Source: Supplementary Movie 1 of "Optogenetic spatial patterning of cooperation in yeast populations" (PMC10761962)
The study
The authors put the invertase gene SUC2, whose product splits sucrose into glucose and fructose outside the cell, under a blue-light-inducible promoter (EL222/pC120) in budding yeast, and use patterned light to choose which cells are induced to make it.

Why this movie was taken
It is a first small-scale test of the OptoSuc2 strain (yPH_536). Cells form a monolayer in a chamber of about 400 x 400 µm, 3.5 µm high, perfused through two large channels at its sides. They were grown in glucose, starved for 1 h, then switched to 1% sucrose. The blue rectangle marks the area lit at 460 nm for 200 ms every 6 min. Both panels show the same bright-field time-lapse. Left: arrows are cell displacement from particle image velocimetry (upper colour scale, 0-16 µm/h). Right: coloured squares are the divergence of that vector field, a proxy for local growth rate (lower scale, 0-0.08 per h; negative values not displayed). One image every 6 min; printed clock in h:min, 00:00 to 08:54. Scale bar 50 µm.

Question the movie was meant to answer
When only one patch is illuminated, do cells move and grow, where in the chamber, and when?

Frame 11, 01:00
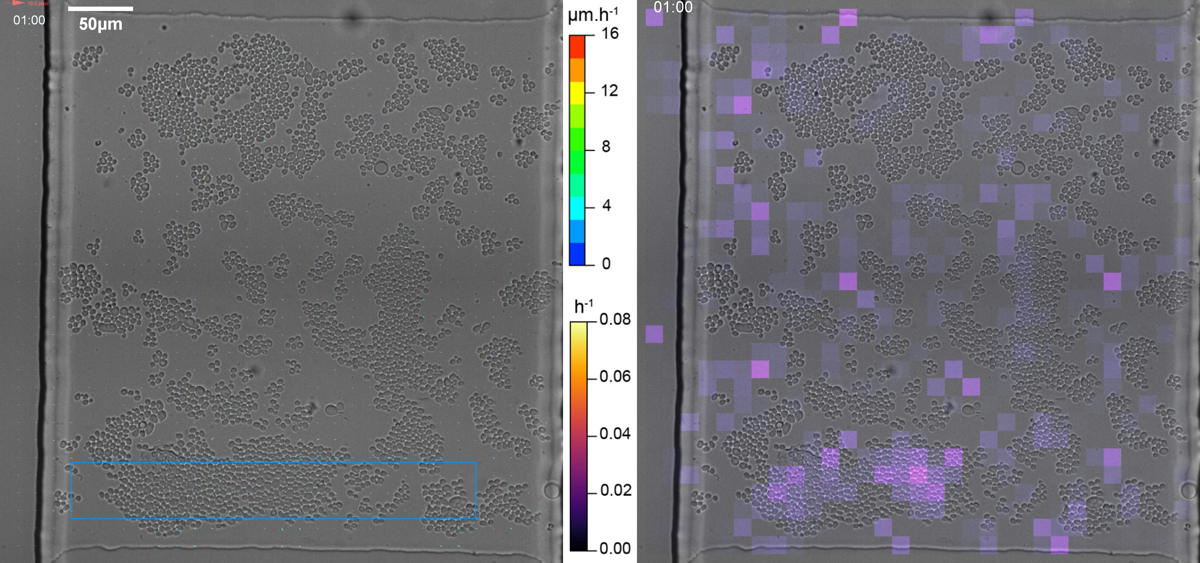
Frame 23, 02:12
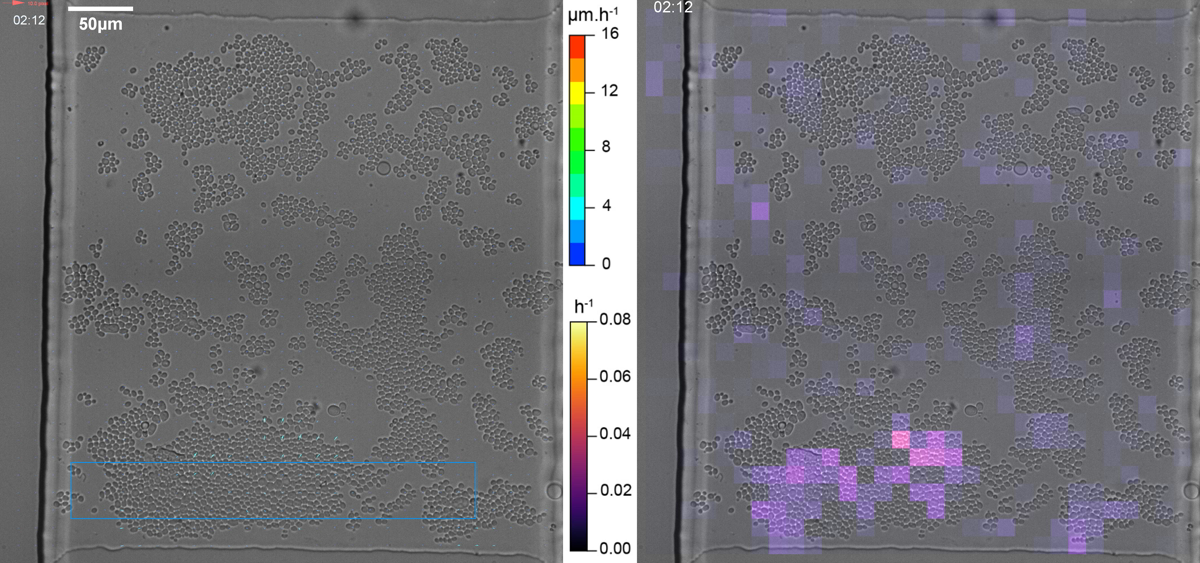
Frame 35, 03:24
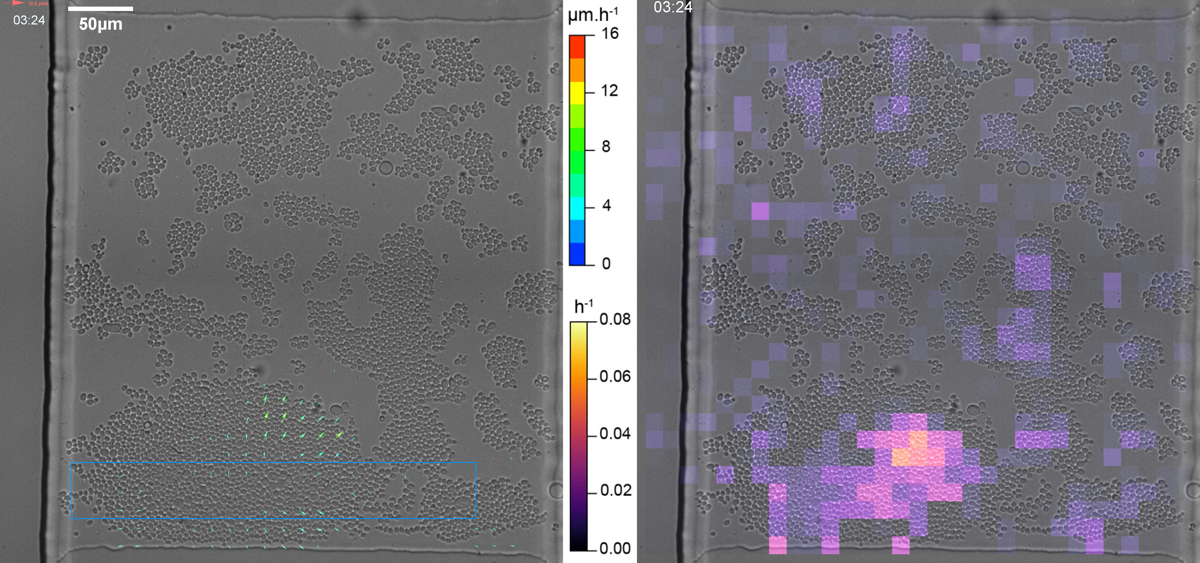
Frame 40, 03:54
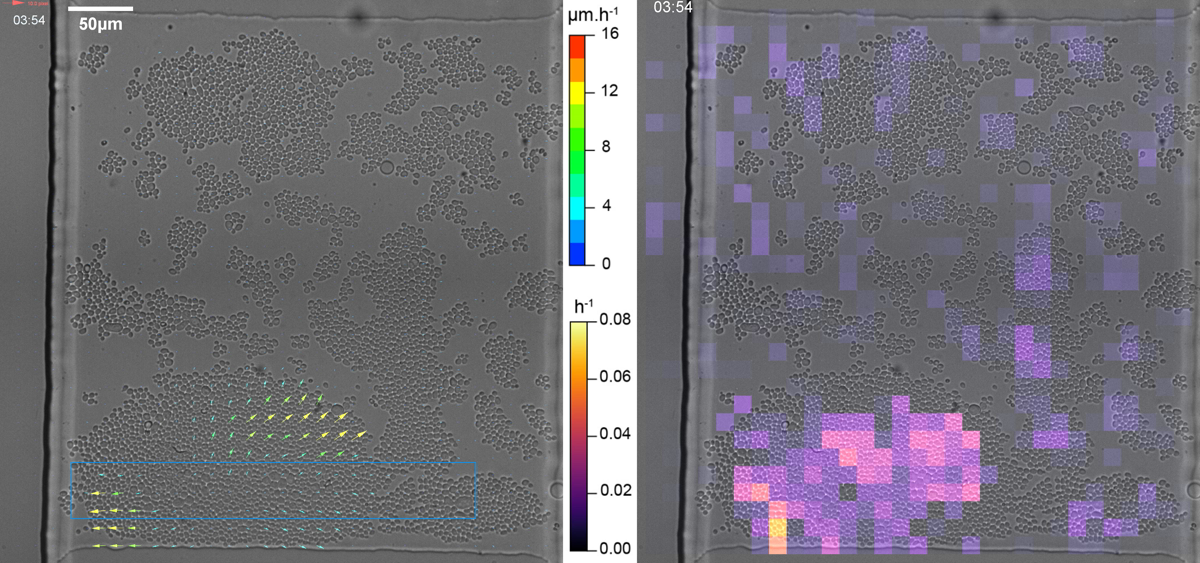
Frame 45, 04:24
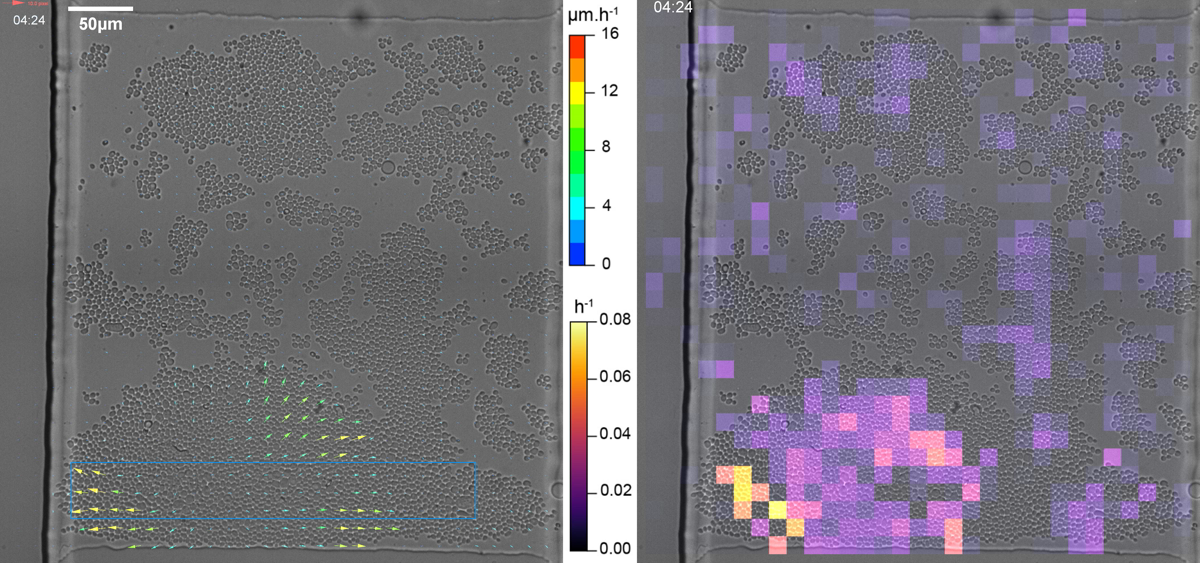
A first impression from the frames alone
Cells under the same nominal light start sustained growth hours apart, in order of local crowding. The dense lit patch shows connected divergence from 01:00-01:30. Scattered clumps at the other end of the same rectangle stay mostly weak or patchy until about 04:30-05:00, apart from a small focus near the end wall. EL222 induction alone should not differ by hours between them. A cooperative threshold is a plausible cause: isolated producers lose most of their hexose, and start growing when the sheet packs around them. If so, starting density as well as the light pattern decides where growth appears. Uneven light and the poor sensitivity of the map to small clumps are alternatives.

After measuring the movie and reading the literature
Sparse lit yeast did not start hours late
Scattered yeast clumps in the lit strip look hours late on the motion-based growth map, but direct outlines and counts show that two of the three measured clumps were already growing within about two hours; the third merged too early to judge.

Two limits come first. Nothing here measures induction or light, and texture tracking does not show equal growth: over 1.5-3 h it gives 0.12-0.16/h in the dense lit patch, 0.06-0.09/h in the right lit clump, and almost nothing in the two smallest lit clumps until 2.5 h.

The first reader saw the dense patch appear in the growth map at about 1 h and the scattered lit clumps at about 4.5 h, and proposed a cooperative threshold. The map contrast is real for 2 of 3 sparse clumps. The third, at the right end, is already clear in the map at 2.3 h.

Direct outlines of the cells, after drift correction, remove the delay of hours for 2 of 3. At 3 h, area had grown 1.44-fold in the dense patch, 1.44 in the right clump and 1.47 in the chain, against 1.08-1.14 in six far-dark clumps. Detected cells agree: 1.44, 1.39 and 1.67, with a far-dark median near 1.15. Buds on the chain are visible by frames 18-25. The remaining small clump reached only 1.22 in counts, within the far-dark range, and merges with the dense sheet at about 2 h, so it cannot be judged.

A shorter lag is not excluded. At 1.5 h the two smallest clumps had barely gained area (1.01-1.02 of the far-dark value, against 1.07 in the dense patch), and their apparent onset falls on a step at frame 19 shared by all clumps. Half an hour to an hour is possible; the 3.5-h gap is not, for the right clump and the chain.

Why does the map miss them? When each clump was expanded artificially at 0.20/h, a similar PIV recovered 0.120/h in the dense patch, 0.103 in the right clump, and 0.036 and 0.032 in the two smallest. The window was my estimate, not the authors' software.

Unlit clumps beside the strip also grew early, 0.12-0.15/h, falling to 0.04-0.05/h further away. Diffusing hexose would do this, but stray light or leaky expression was not tested.

Fig. 3 shows the uneven map without comment. The Peer Review File says PIV misses growth when cells are few, and Supplementary Fig. 5 shows fluorescent clumps hours before map signal. Density-dependent growth on low sucrose is published (PMC3153487). No other movie opened resolves clumps. The verdict, from one chamber and three clumps: chiefly a known limit of the map, useful as a warning against reading onset times of small clumps from it.

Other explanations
1. Cooperative threshold delaying growth by hours. For: map timing of Sa and Sb; flat tracking in both until 2.5 h. Against: S2 and Sb area and counts. About 5% for hours. 
2. A short lag, about 0.5-1 h, in the smallest lit clumps (Sa, Sb). For: 1.5-h areas, Sa counts, tracking. Against: Sb count 1.18 at frames 9-13 (only 13 cells), visible buds by frame 18. Not excluded; about 30%. Its cause, hexose loss or otherwise, is untested. 
3. Uneven illumination. Would slow the right end; S2 is not late. Dose unmeasured. About 3%. 
4. Sparse lit clumps fed by the dense patch. Compatible: unlit N3 and L1 grow early (0.142, 0.149/h) and dark rates fall with distance (U1 0.122, U2 0.083, U4 0.046, U3 0.042/h). Cannot be separated from self-feeding, stray light or leak. About 40% as a contributor. 
5. Focus or segmentation artefact producing the small-clump growth. The frame-19 step affects all clumps; far-dark controls reach only 1.08-1.14 in area at 3 h, but timing near 1.8 h is affected. About 10%.

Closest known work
Nearest: PMC10761962 (source, opened with supplements). Its Peer Review File states the size-dependent PIV limit, for dark cells; what is left is only that it also covers sparse lit clumps. 
PMC3153487 (passages opened): growth on 16 mM sucrose depends on cell density, and clumps grow where single cells cannot; same as the proposed mechanism, but in wells at low sucrose, not at 1% sucrose beside a large patch. 
PMC3614033 (abstract only): low sucrose selects clumping; same principle. 
PMC8386412 (abstract only): optogenetic public-good control in yeast; not checked for clump timing.

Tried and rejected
Drift registration on a window with the burnt-in label gave zero; replaced by a fixed dark spot. Affine dilation over 30 min read near zero even in the dense patch, failed its positive control and was discarded. A first cell counter lost counts in the dense patch; replaced. An all-clump regression on size and distance showed no significant relation but was spoiled by merged components and wall objects. Frame-to-frame tracking recovered 0.17-0.18 of a synthetic 0.20/h; it was kept as evidence against me, with the caution that it loses dividing cells and reads 0.02-0.06/h in far-dark clumps. The single-grid synthetic PIV was replaced by 16 grid positions for each clump and 4 for the dense patch.

